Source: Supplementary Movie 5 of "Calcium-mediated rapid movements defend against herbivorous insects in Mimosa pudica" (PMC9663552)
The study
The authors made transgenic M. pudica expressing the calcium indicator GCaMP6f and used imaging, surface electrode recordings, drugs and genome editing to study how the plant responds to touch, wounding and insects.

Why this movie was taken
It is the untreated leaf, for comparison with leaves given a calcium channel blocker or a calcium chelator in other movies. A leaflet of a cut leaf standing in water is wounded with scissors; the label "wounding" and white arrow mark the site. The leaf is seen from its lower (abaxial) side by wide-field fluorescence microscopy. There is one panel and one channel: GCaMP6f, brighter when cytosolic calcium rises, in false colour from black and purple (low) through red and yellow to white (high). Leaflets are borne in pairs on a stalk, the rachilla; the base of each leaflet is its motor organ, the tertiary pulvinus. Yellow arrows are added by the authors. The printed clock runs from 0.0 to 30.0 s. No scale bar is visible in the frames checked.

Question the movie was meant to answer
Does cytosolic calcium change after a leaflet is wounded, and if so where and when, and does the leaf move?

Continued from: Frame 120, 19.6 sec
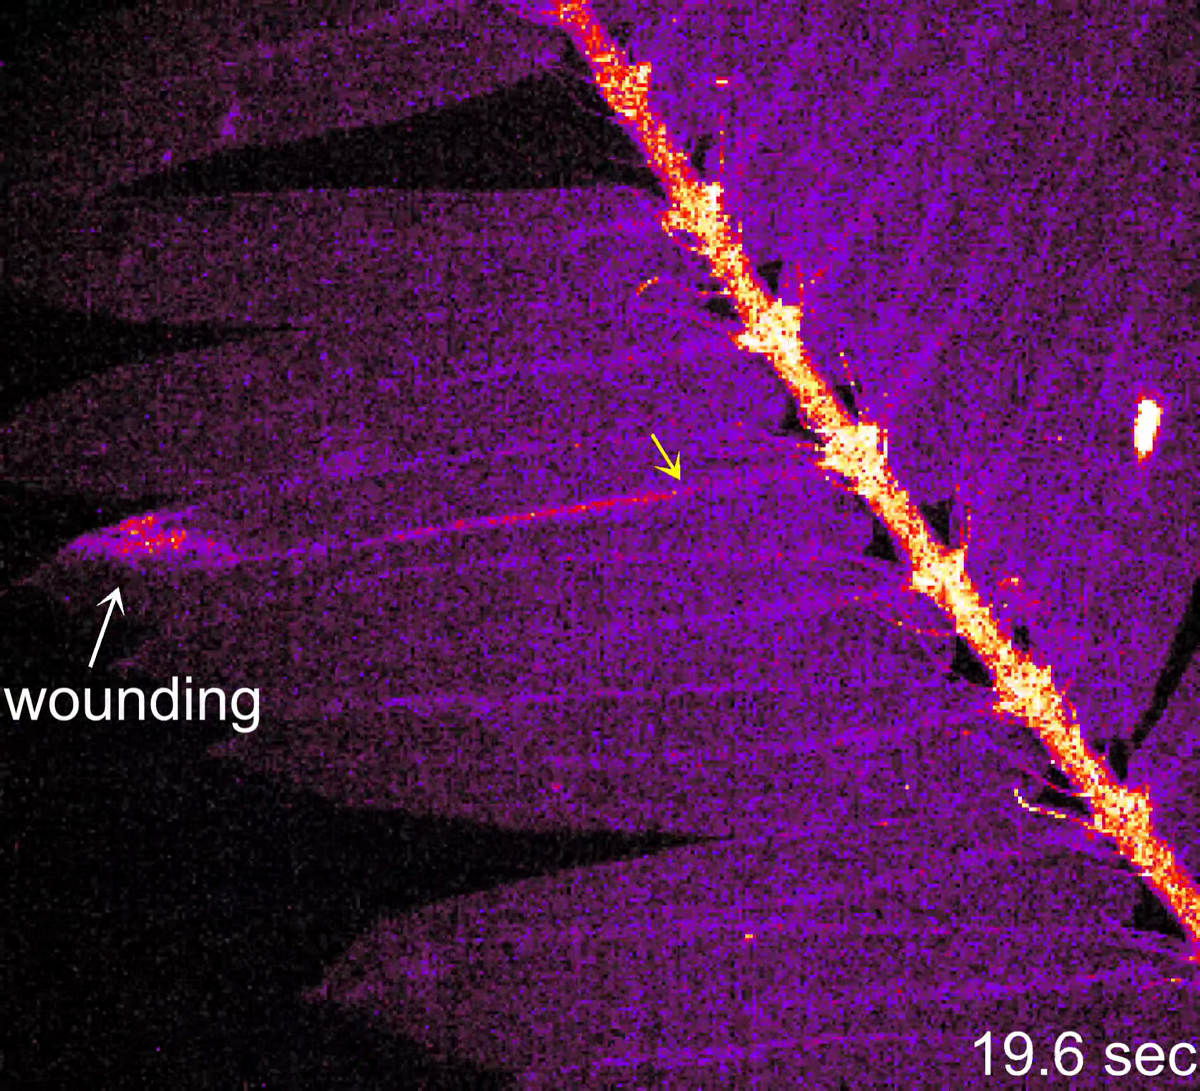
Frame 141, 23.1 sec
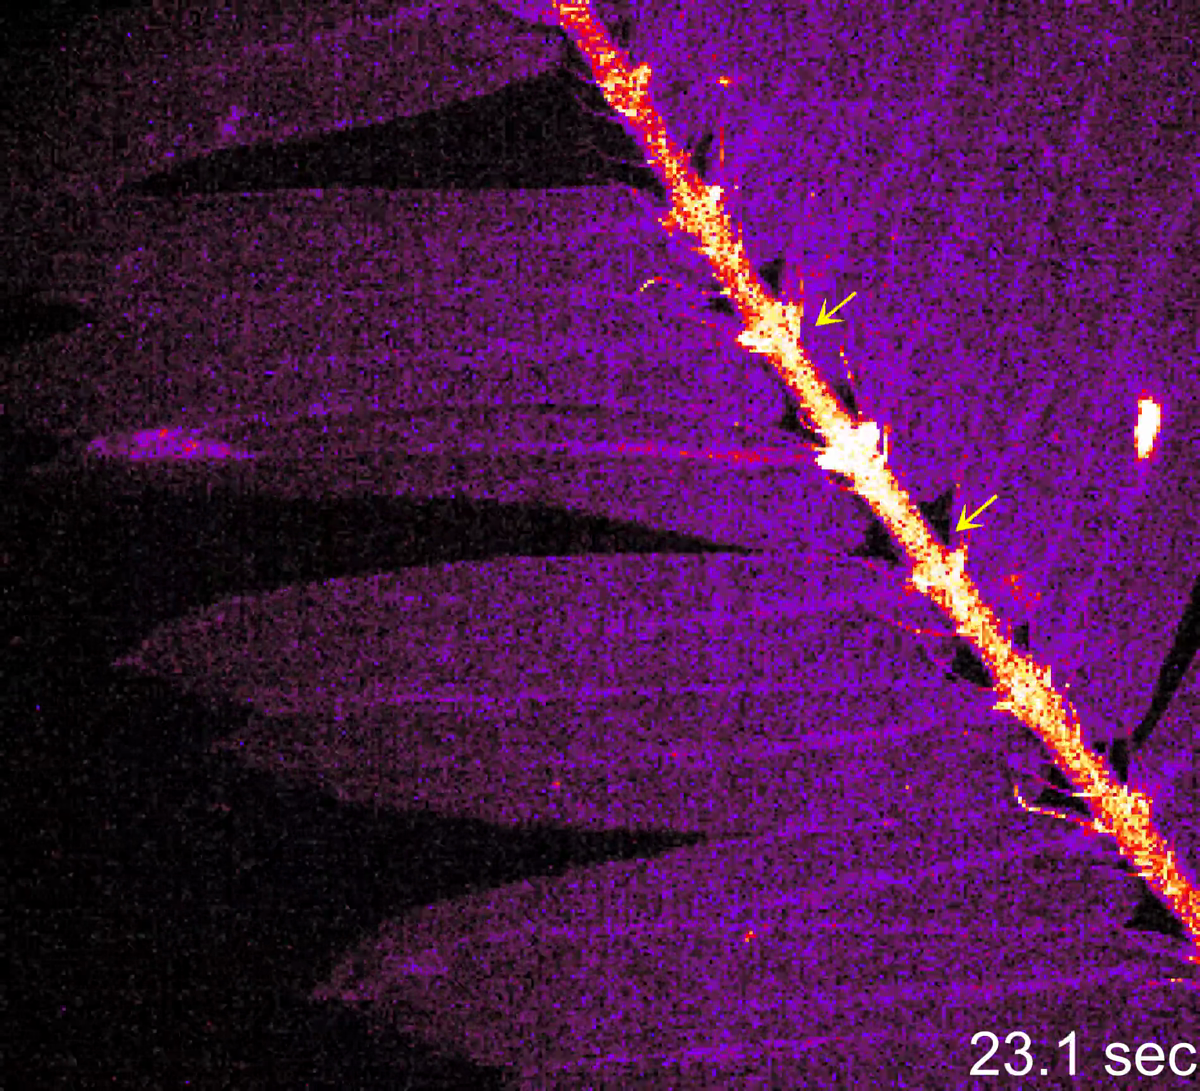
The calcium wave has reached the wounded leaflet's own pulvinus, and folding has begun. The vein front arrives at the leaflet base by 21.5 s. On this side of the rachilla, GCaMP6f in the pulvinus rises above baseline at about 21.8 s and the blade is moving by 21.9 s. Pulvinar calcium and movement start too close together to rank, though the vein wave clearly came first. Calcium could activate anion channels in the motor cells, depolarising them and driving out potassium and water.

The blade swings quickly, then almost stops by about 22.8 s. It swings over one neighbour, opening a gap on the other side. In Mimosa, leaflets fold upward and toward the rachilla tip, so that neighbour probably lies tipward. The neighbour's outer part shifts tipward too, although its own pulvinus is still near baseline, so the wounded blade is probably pushing it.

Calcium also crosses the rachilla: the facing pulvinus of the pair brightens at about 22.4–22.8 s, and an opposite leaflet, probably the wounded one's partner, moves slightly from about 22.4 s.

From the pulvinus, the signal enters the rachilla and splits both ways, brightening it nearly to the next pulvini by 23.1 s. Because the rachilla stays still, this is probably a real calcium rise. It travels about twice as fast as in the vein. The leaflets further along the rachilla remain spread.

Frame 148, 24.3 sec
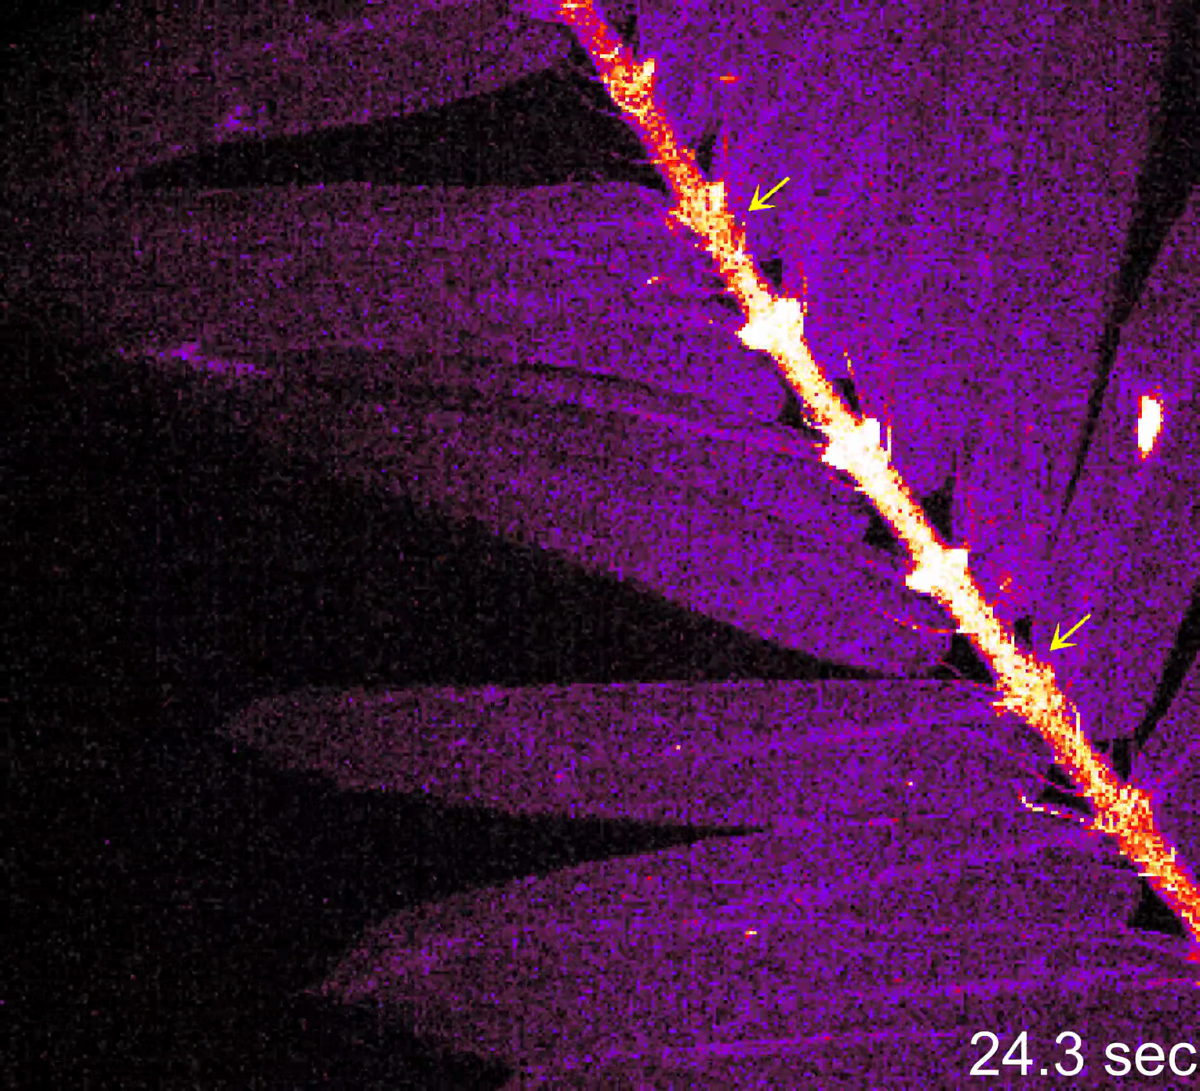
The calcium wave is now recruiting one leaflet pair after another along the rachilla, so a wound in one blade has become a response of the wider leaf. The leaflet just baseward of the wounded one folds. GCaMP6f in its pulvinus is clearly raised by 23.4 s while its blade is still in place; the blade starts to swing by 23.6 s and has crossed the gap by 23.8 s, then rotates further. Here, unlike in the wounded leaflet, the order is visible: pulvinar calcium first, bending within about 0.2 s. That fits calcium triggering ion and water loss from the motor cells, though timing alone does not prove cause.

The next tipward leaflet responds almost in step. Its pulvinus rises at about 23.6–23.7 s, and its blade swings over its own tipward neighbour between 23.6 and 23.9 s, closing the notch between them. Calcium and movement are too close to rank here, and the wounded blade, which makes a second swing at the same moment, may push it. Across the rachilla a gap opens between blades, so opposite leaflets are folding too.

Both fronts advance roughly one more pulvinus, at similar speeds, and calcium stays high behind them. The wounded blade's weaker signal may only reflect its tilt.

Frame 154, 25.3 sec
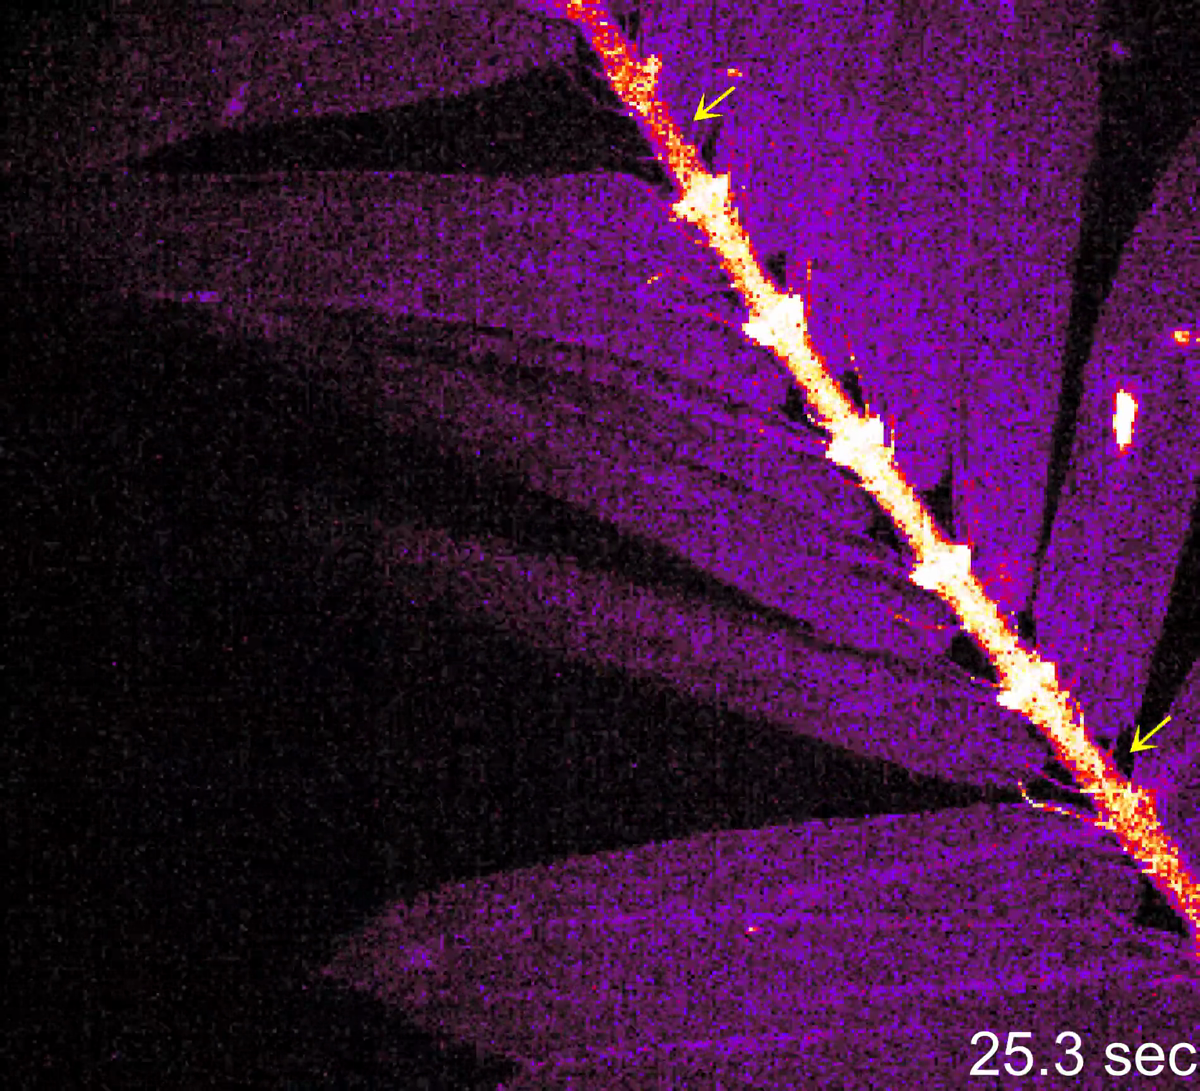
The leaf is folding in sequence as calcium spreads along the rachilla. The second leaflet baseward of the wounded one now responds. Its pulvinus is already rising at 24.3 s and is strongly raised by 24.6 s; the blade holds still until 24.4 s, starts to move at 24.6 s and swings steadily toward the rachilla tip through 25.3 s. This repeats the order seen in the previous baseward leaflet, calcium before bending. The next leaflet toward the base, whose pulvinus is still near baseline, stays spread, so each leaflet probably waits for the signal to reach its own motor cells.

Both fronts still pass about one pulvinus per second, without weakening, as expected if vascular cells keep regenerating the signal. Widening gaps across the rachilla show the opposite leaflets folding too.

Tipward, the second pulvinus beyond the wounded leaflet's own rises by about 24.9 s, and its blade has barely begun to shift by 25.3 s. The first tipward leaflet, moving since 23.6 s, keeps sliding over it. Overlap and tilt away from the viewer hide how far either has folded. Calcium behind the fronts remains high, so recovery has not visibly begun.

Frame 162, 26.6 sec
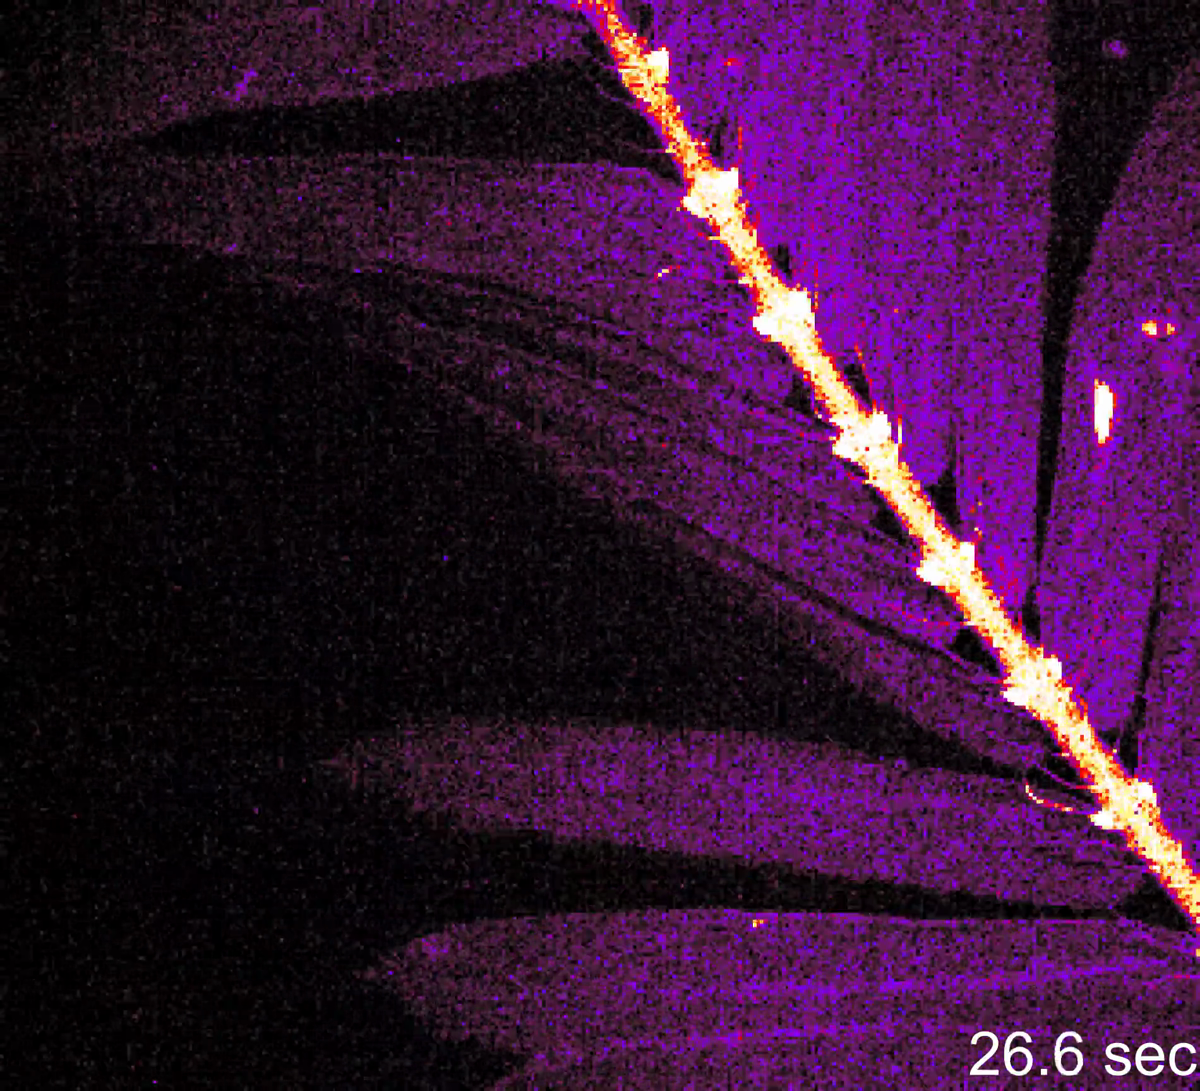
The third leaflet baseward of the wounded one now joins the folding sequence. Its pulvinus starts to brighten by about 25.5 s and is strongly raised at 25.7 s, when the blade has barely begun to move; by 25.9 s the blade is clearly swinging tipward, and by 26.6 s it has separated from its still-spread baseward neighbour. The second baseward leaflet moves fast at first, then slows as it narrows toward edge-on, probably because motor-cell turgor nears a new, lower balance.

Tipward, a third pulvinus rises by about 26.0 s. The second tipward leaflet, whose own pulvinus rose at about 24.9 s, narrows and shifts tipward only gradually, so this blade either folds more slowly than the baseward ones or is partly hidden while it does. Across the rachilla, opposite leaflets also close up on their tipward neighbours.

Both fronts now leave the view, and the rachilla and pulvini behind them stay high. The unwounded blades show no comparable wave running outward along their veins, so the detectable long-distance response stays mainly in the rachilla and pulvini, where it can drive movement.

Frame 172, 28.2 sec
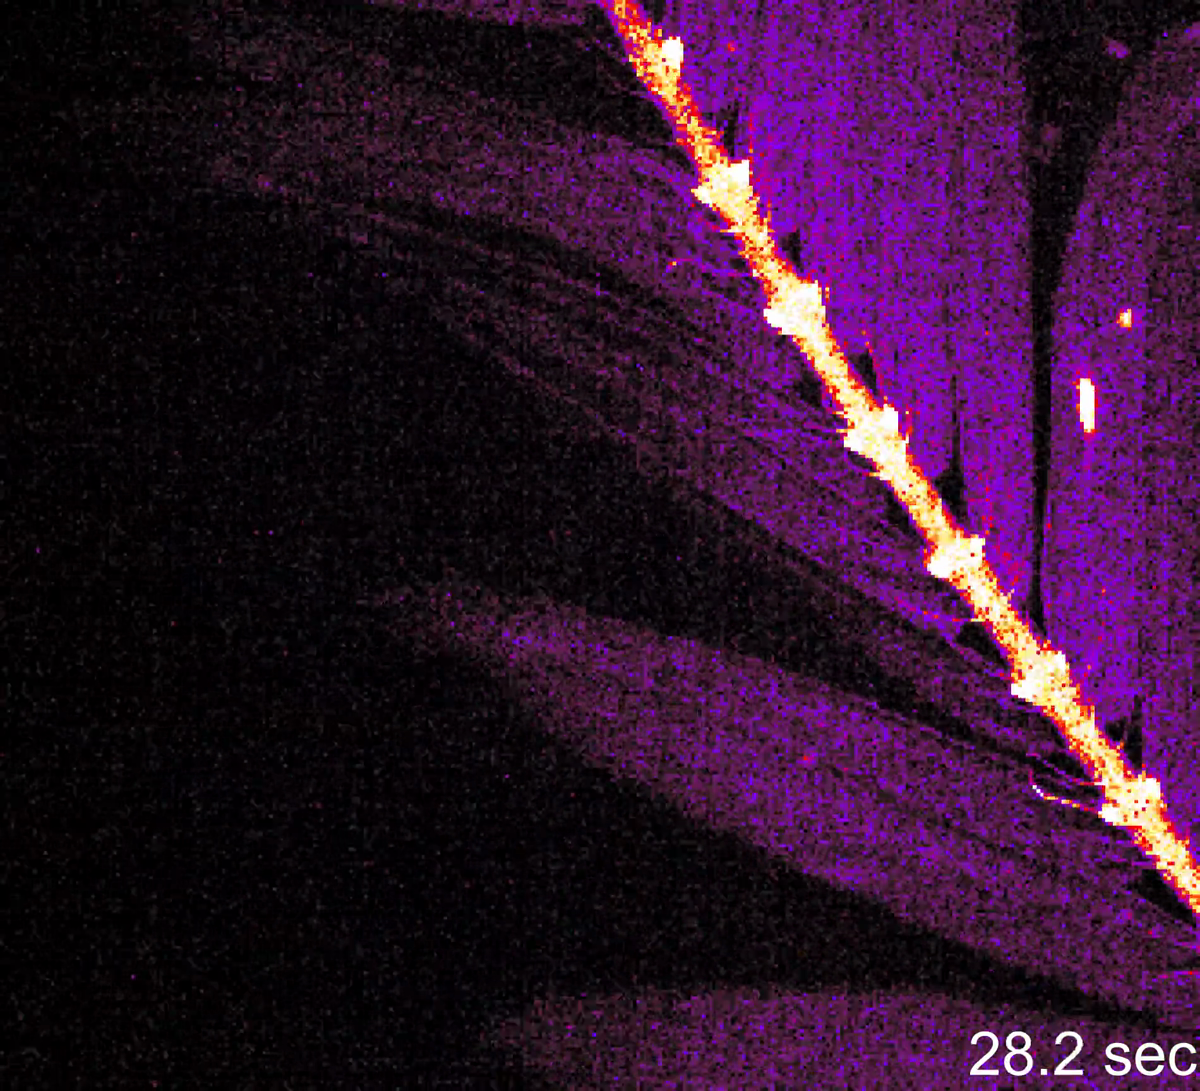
Folding now reaches the fourth leaflet baseward of the wounded one, although the calcium front has already left the view. Its blade has shifted only a little by 26.9 s, moves quickly through 27.1 s, and has closed the gap and overlapped the third leaflet by 27.4 s; both then narrow more gradually. This start comes about 1 s after the third leaflet's, matching the earlier pace of about one pulvinus per second. The next leaflet stays spread until about 27.9 s and may be starting to move at 28.2 s. Its pulvinus is out of view, so calcium there is inferred.

Tipward, the second leaflet swings further, and the third, whose pulvinus rose at about 26.0 s, clearly moves from about 26.7–27.0 s, again after its calcium. Both blades dim, especially at their outer ends, which probably reflects the ends lifting away from the viewer, not falling blade calcium.

The visible pulvini keep most of their rise, so motor cells have probably not restored resting calcium. The rachilla between them has begun to fade: some segments on either side of the wounded leaflet have lost about half of their rise by 28.2 s while staying as sharp as before. Vascular cells may therefore start clearing calcium sooner than the pulvini, though less glow from the blades folding away, or saturation in the pulvini, could exaggerate the contrast.

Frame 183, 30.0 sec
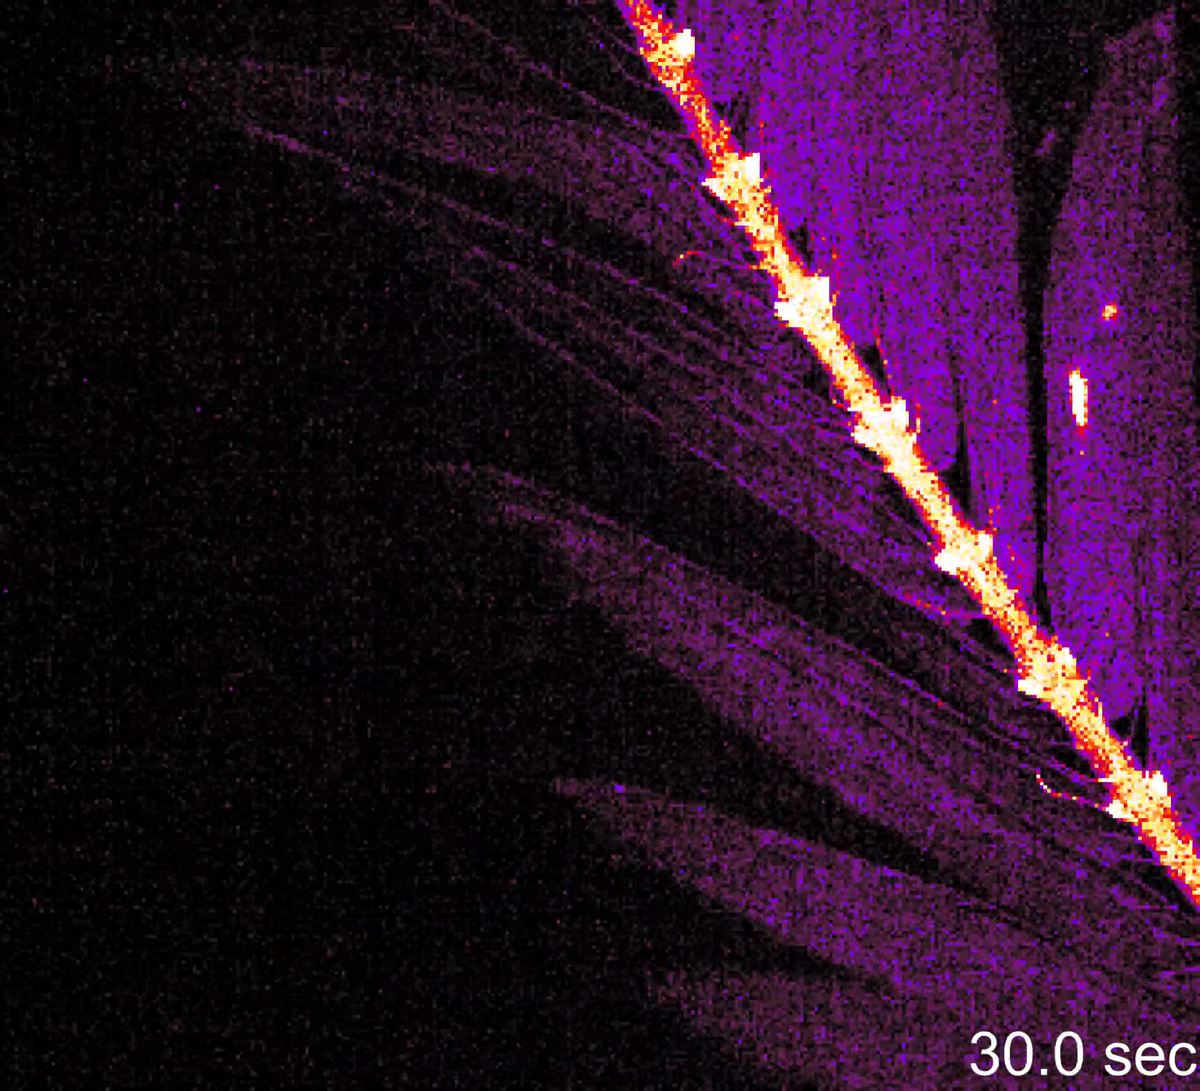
The leaf keeps folding leaflet by leaflet toward its base, so the wound's effect has now passed well beyond the visible calcium. The next baseward leaflet, whose start was uncertain at 28.2 s, is indeed moving: its blade swings tipward quickly at first, then slows by 30.0 s as it narrows. Another blade enters behind it by 29.7 s, already moving tipward. Their pulvini are out of view, so the calcium wave driving them is inferred. Earlier leaflets continue to narrow toward edge-on, and an opposite blade rotates toward the rachilla, fitting gradual turgor loss after a fast start.

Calcium is now falling along the rachilla in both directions from the wounded leaflet. GCaMP6f between the first and second baseward pulvini is nearly back to its level before the wave, and outer tipward segments have dropped as far, with no loss of focus. The segments flanking the wounded leaflet's own pulvinus keep about two thirds of their rise although they responded first, so clearance does not simply follow arrival time; continued input from the wound is one possible reason. Most visible pulvini also keep much of their rise. Less glow from folded blades may add to the fall.

Across the movie, calcium spread from wound to vein to rachilla, and preceded bending wherever the two could be ordered. Whether calcium is required needs the blocker and chelator movies.

